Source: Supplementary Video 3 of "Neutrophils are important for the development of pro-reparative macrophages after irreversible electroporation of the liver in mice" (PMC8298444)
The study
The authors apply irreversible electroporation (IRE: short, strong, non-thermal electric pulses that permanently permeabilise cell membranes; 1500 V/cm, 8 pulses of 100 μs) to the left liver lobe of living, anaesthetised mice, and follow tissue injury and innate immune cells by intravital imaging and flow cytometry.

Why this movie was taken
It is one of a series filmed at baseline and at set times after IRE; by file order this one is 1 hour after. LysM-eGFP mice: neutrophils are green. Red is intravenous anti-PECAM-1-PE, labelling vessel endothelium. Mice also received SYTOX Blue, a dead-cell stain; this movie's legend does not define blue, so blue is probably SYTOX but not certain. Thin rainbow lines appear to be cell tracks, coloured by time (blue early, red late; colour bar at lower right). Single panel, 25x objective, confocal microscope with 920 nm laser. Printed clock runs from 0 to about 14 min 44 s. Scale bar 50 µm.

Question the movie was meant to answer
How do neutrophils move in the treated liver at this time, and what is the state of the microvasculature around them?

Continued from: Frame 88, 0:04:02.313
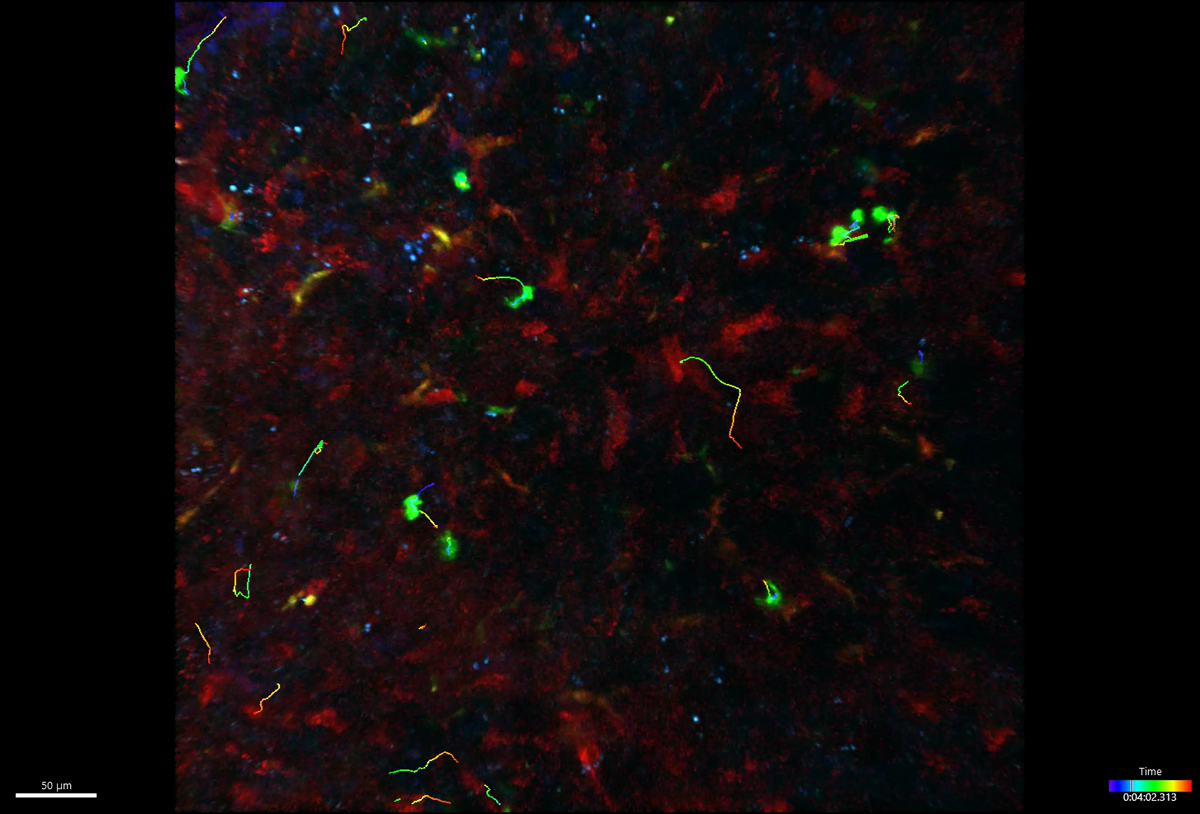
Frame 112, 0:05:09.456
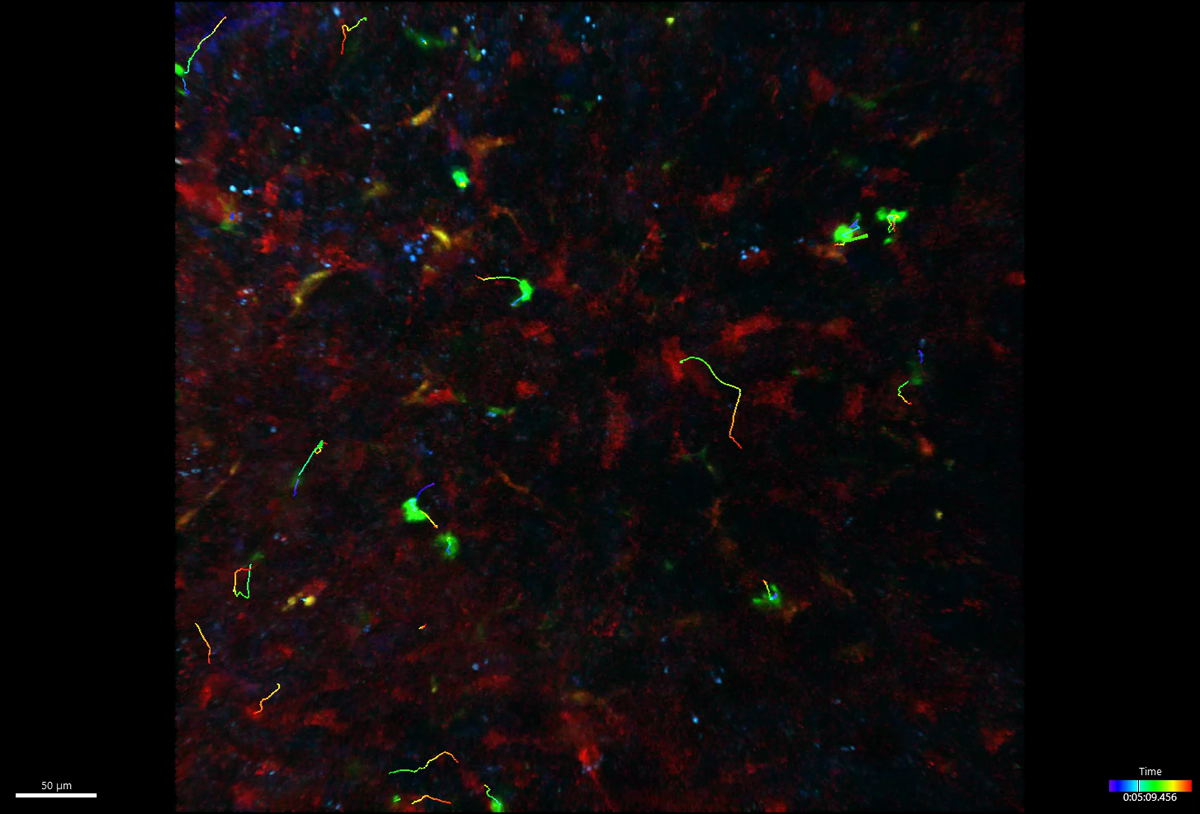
Several neutrophils leave their probing state and take short steps. The curved cell above the left-of-centre neutrophil completes the step suggested earlier: it draws in its thinner arm, confirming that as the rear, and gathers into the upper end. It gains only about 4 µm in 67 seconds, probably through myosin-driven retraction. The dim cell below the small group resumes its travel by roughly 7 µm, so its halt was a pause. The left-of-centre cell broadens with little net movement.

In the group, the middle rounded body gradually shrinks from view while the outer members reshape, leaving a wider gap. It may have left focus or been drawn into a neighbour; loss of this body alone does not show death.

Two neutrophils appear at the lower tissue edge, on their tracks, so crawling in from outside the field is likely.

PECAM-1 patches keep their layout. The faint, nucleus-sized bodies in the probable SYTOX channel strengthen by about a fifth while the patches stay level. Dye may be starting to reach nuclei of cells whose membranes have failed, most likely hepatocytes by their size.

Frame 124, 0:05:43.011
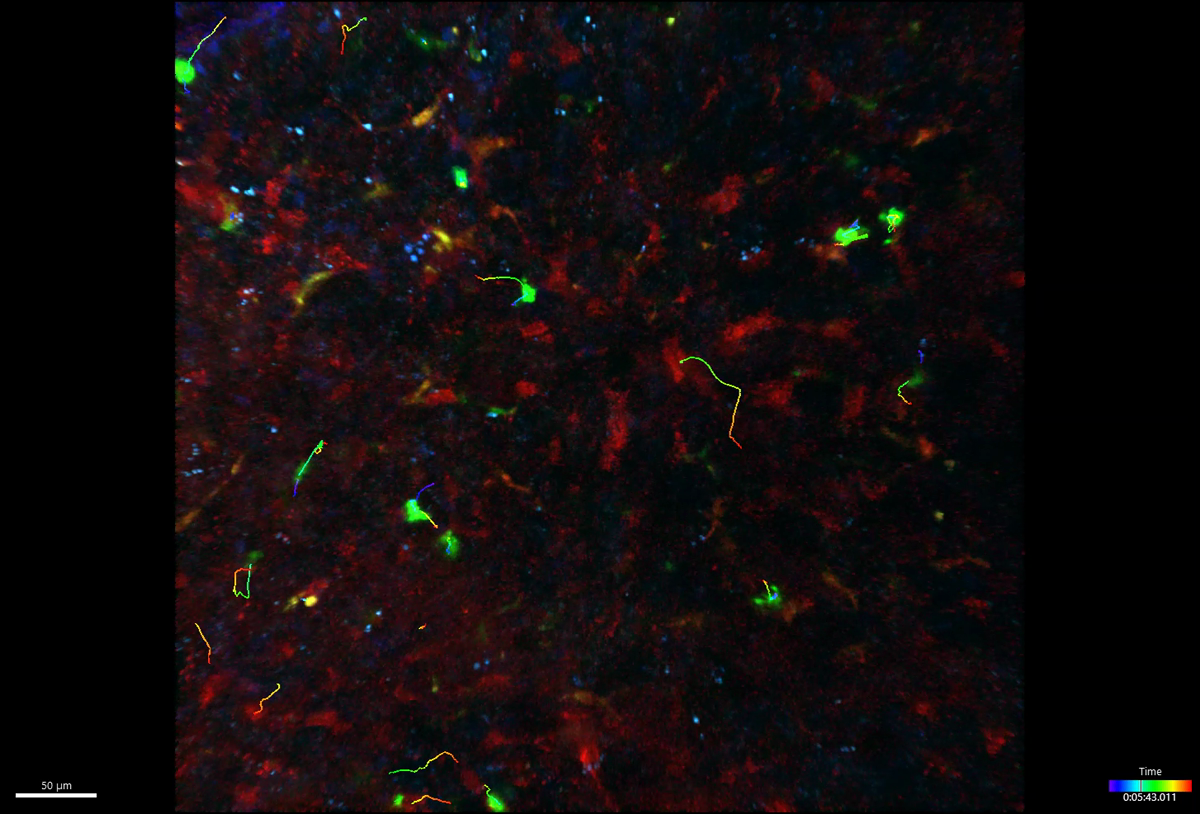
Two neutrophils at the left of the field do most of the moving while the others stay in their probing state. The upper-left cell returns to the field edge: its visible part grows steadily over about 30 seconds into a large, rounded body. It has probably crawled back in along its track, so its earlier slip outward was a reversal rather than a departure.

The dim neutrophil farther left sharpens into a thin, elongated cell aligned with its track, its centre moving about 5-8 µm along it. Its return makes death with eGFP loss unlikely and supports the earlier focus reading. The stretched shape fits directed crawling, perhaps within a narrow sinusoid, though PECAM-1 outlines no wall.

The curved neutrophil rounds up and shifts about 2 µm back from its track's bend, so its step has paused. In the small group, the far cell draws in its lateral spread.

The fixed puncta and PECAM-1 patches sharpen by about a tenth, which suggests a small depth change. The nucleus-sized probable SYTOX bodies gain about three times as much, so focus alone does not explain them; more dye is probably entering nuclei of permeable cells.

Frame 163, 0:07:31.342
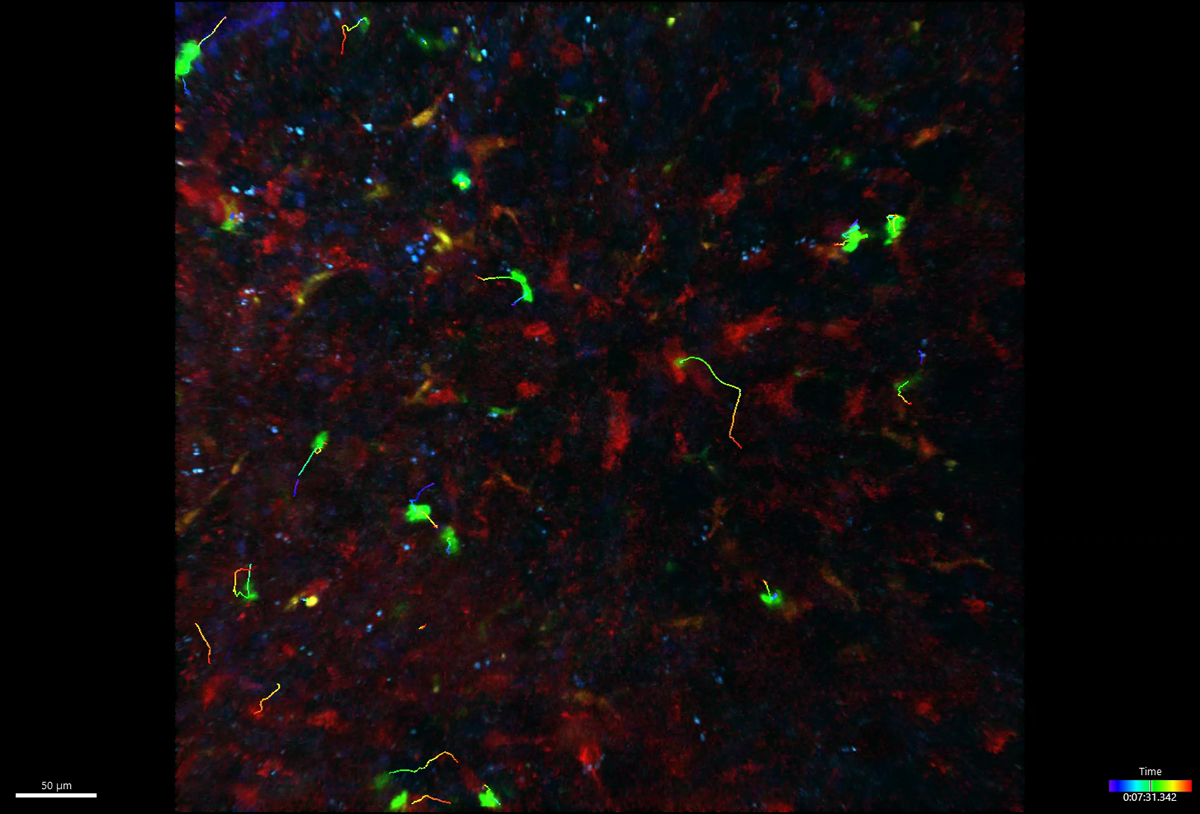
Several neutrophils now crawl in earnest, so the population is more motile than in the previous interval. The dim neutrophil farther left slides about 20 µm along its track, mostly in the first minute and a half, then gathers its stretched body into a compact one at the track's upper end. Rear retraction has probably caught up with a stalled front. Below it, a faint neutrophil follows the first arm of its looped track for about 23 µm, roughly 13 µm/min.

The curved cell ends its pause: it grows a lobe toward its track's bend and becomes a crescent again, probably by renewed actin extension. The upper-left cell elongates and enters the field by several micrometres, strengthening the crawling-in reading. The left-of-centre cell only reshapes.

Faint neutrophils appear at the starts of late tracks near the centre and the upper edge. The upper-edge cell sharpens while sliding about 8 µm, which favours crawling up from depth over sudden arrival in blood.

Nucleus-sized probable SYTOX bodies now brighten across the whole field, by about 40%, while fixed puncta and PECAM-1 patches stay level. Dye is probably entering nuclei of many permeabilised cells, mostly hepatocytes. Delayed membrane failure or slow dye delivery to cells already permeable would look the same.

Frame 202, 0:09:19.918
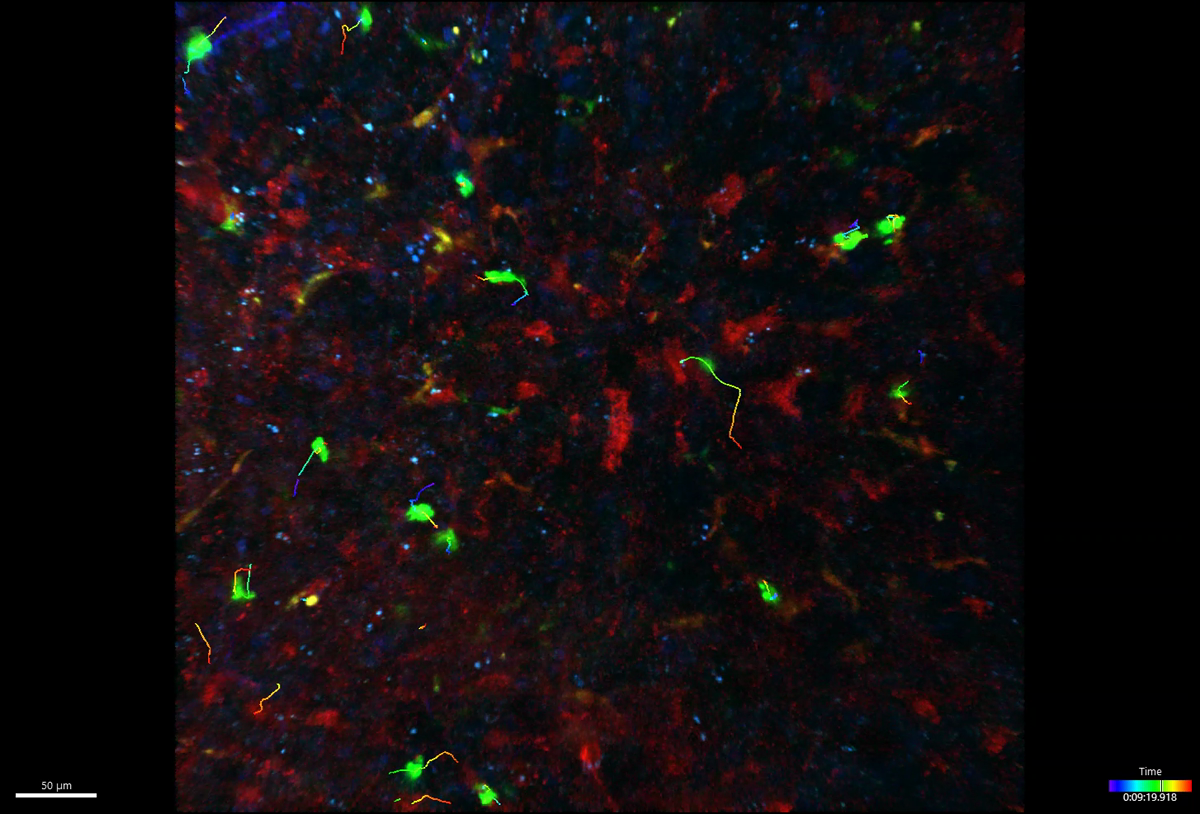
Neutrophil crawling is now clearest in the curved cell above the left-of-centre neutrophil, which turns the bend its front had been probing. Over 109 seconds its front extends beyond the bend, its bulk follows by about 13 µm (roughly 7 µm/min), and a thin tail is still rounding the corner. Actin-driven extension has probably been stabilised here, with rear contraction lagging. Such bending fits confinement in a sinusoid, but PECAM-1 still shows no wall.

The upper-left neutrophil moves about 10 µm further in and rounds up, leaving a short tail. Near the lower edge, a neutrophil advances along its track while the adjacent edge body disappears; whether these are one cell is unclear. The faint central neutrophil elongates along its track, so it is crawling locally.

Others pause: the farther-left cell stays at its track's upper end, and the small group only changes shape.

Around them the nucleus-sized probable SYTOX bodies go on brightening, by about a quarter, with PECAM-1 patches level. Neutrophils with intact eGFP therefore crawl among growing numbers of dye-positive nuclei, without gathering on any of them.

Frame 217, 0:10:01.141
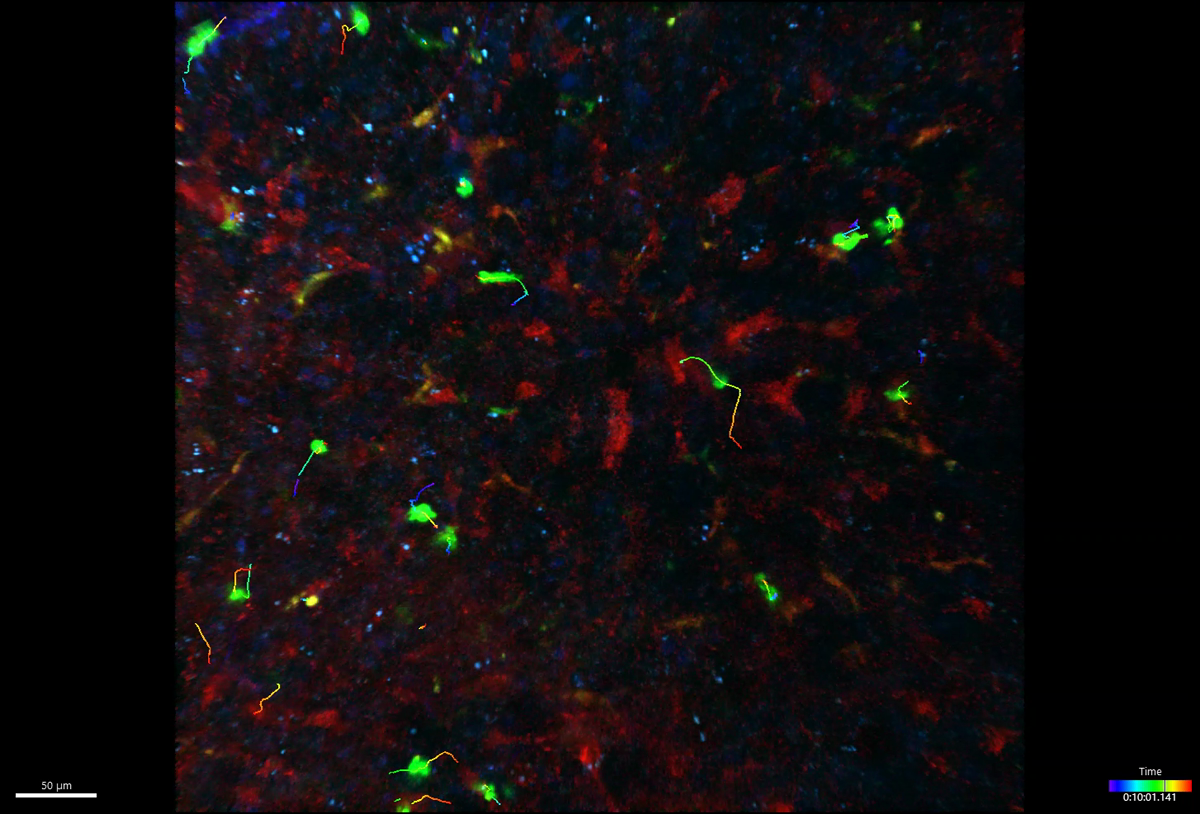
Neutrophil motility stays uneven, and the central cell now makes the quickest move. It was stretched along its track, then gathers into a compact body near the next bend, its centre advancing about 12-13 µm in 41 seconds, roughly 18 µm/min. Its front had probably anchored ahead, letting myosin contraction bring up the rear. It stays in view and follows a bent path, which favours crawling over transport by blood.

The curved cell finishes its corner: its tail shortens, its front gains a few micrometres and it straightens into a rod. The cell on the looped track shifts its bulk around the first turn. By contrast, the farther-left cell rounds up early and stays put, probably having lost its polarity, while the left-of-centre cell barely changes.

A small body reappears at the lower edge while its neighbour remains inside the field, which favours two separate neutrophils.

PECAM-1 patches and the nucleus-sized probable SYTOX bodies hold nearly steady over these 41 seconds, so dye uptake is too slow to show here.

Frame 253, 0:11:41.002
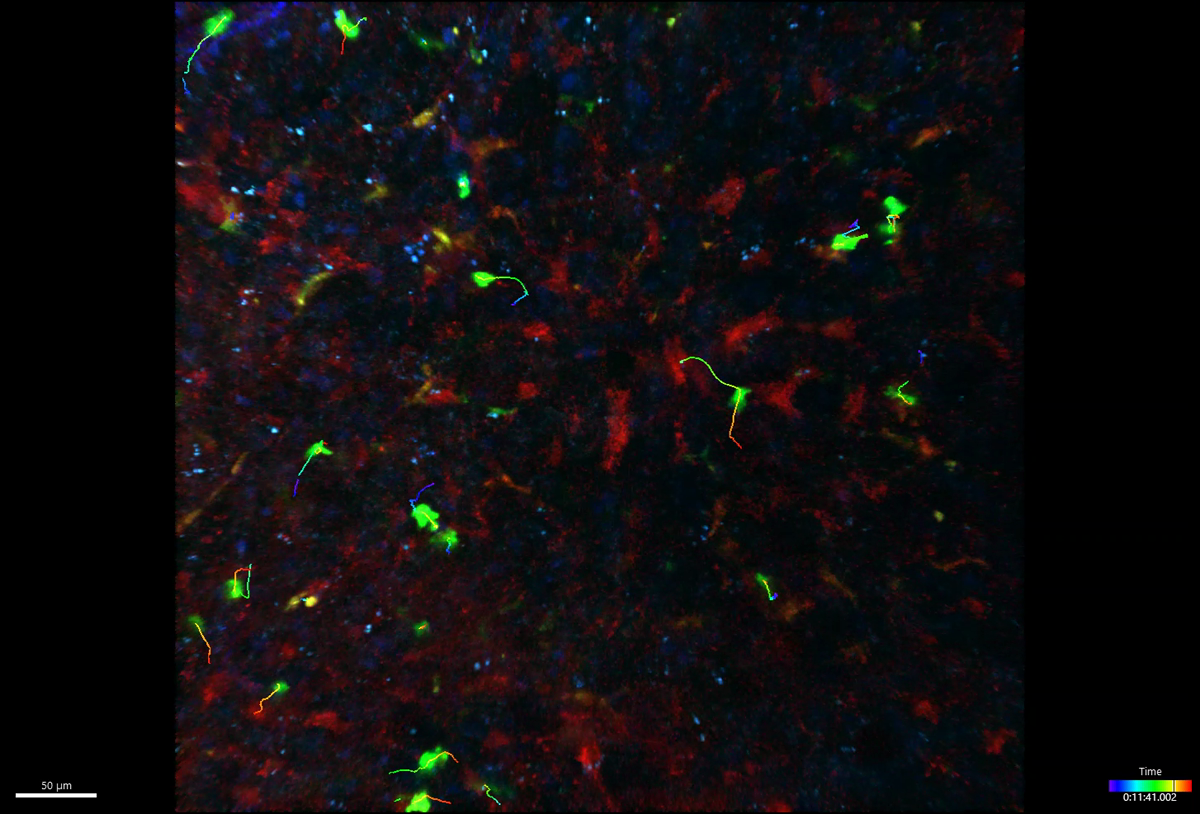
Neutrophils keep crawling in short cycles of extension, turning and rear retraction, and more of them are now in view. The central cell covers most of its roughly 15 µm in the first 30-50 seconds, reaches the bend of its track and slows there. It then sends its front around the corner and stretches into the new arm. The slowing probably reflects the time needed to rebuild an actin front in a new direction.

The curved cell, now past its corner, swells at the front while its rear tapers and shortens, so contraction probably pushes the cell body forward. The upper-left neutrophil advances about 14 µm. The left-of-centre cell pushes lobes toward the dimmer neighbour just beyond its track, its body following by about 3 µm.

Two neutrophils sharpen at the starts of late tracks near the left edge, and a lower-edge cell enters more fully as another dims. Exchange with other depths or outside the field fits better than death, which would not explain gains and losses together.

PECAM-1 patches keep their layout. Nucleus-sized probable SYTOX bodies brighten by about a tenth and stand across both halves of the field, so more nuclei take up dye while the neutrophils crawl.

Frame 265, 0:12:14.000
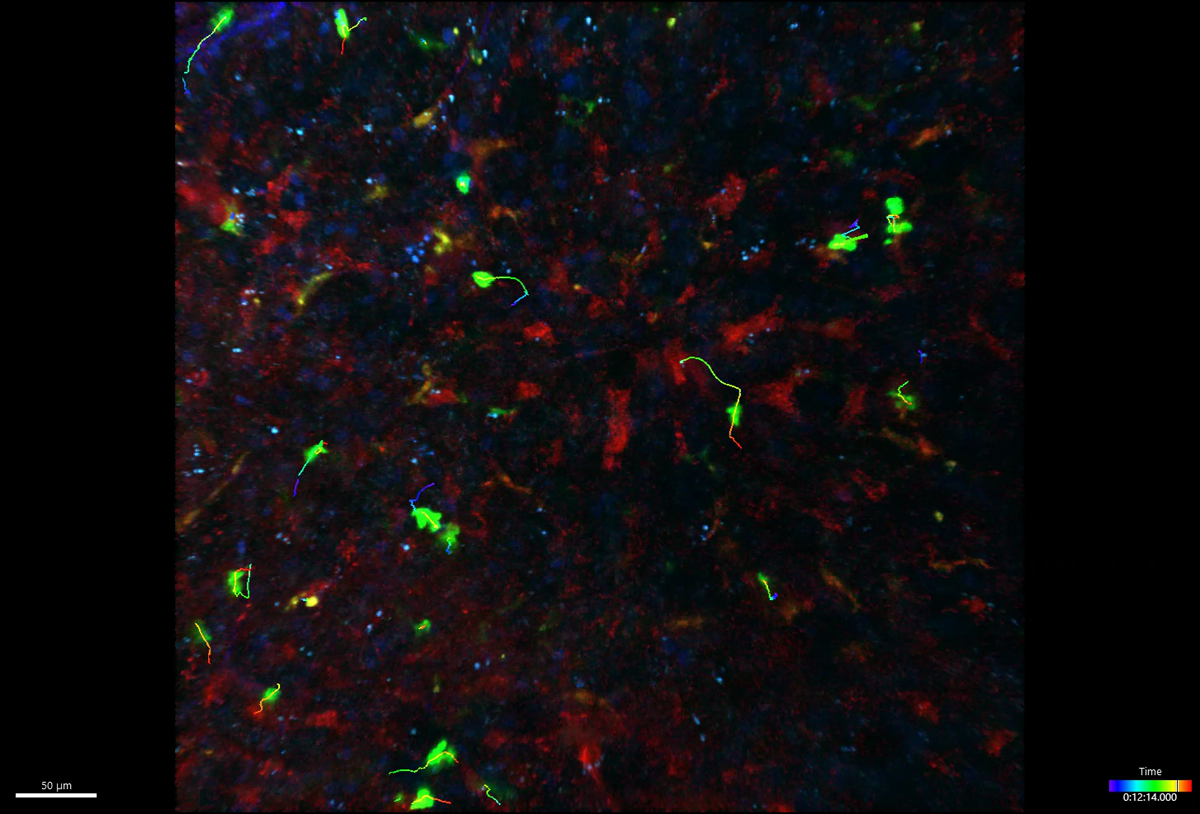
The central neutrophil turns the corner it had been probing and crawls steadily into the new arm of its track. Its centre moves about 10 µm in 33 seconds (roughly 18 µm/min), and the rear clears the bend as the cell gathers into a compact spindle. This supports the idea that it slowed to build a new front: once actin growth was committed to that direction, contraction probably brought the rear through without another pause.

Neighbours advance less. Two small cells near the left edge each slide roughly 7 µm along their tracks, and the upper-left cell shifts about 4 µm toward the upper edge as it begins to dim. The curved cell, rounded at its front, stalls. The left-of-centre cell's lobes reach its dimmer neighbour, so the two outlines touch, though they may lie at different depths. In the small group, one far member spreads a lobe sideways without leaving.

A nearly stationary neutrophil in the upper left rounds up over a nucleus-sized probable SYTOX body. That body sits off-centre and does not move with it, so it more likely belongs to a dead cell beneath than to this neutrophil.

PECAM-1 patches hold their layout.

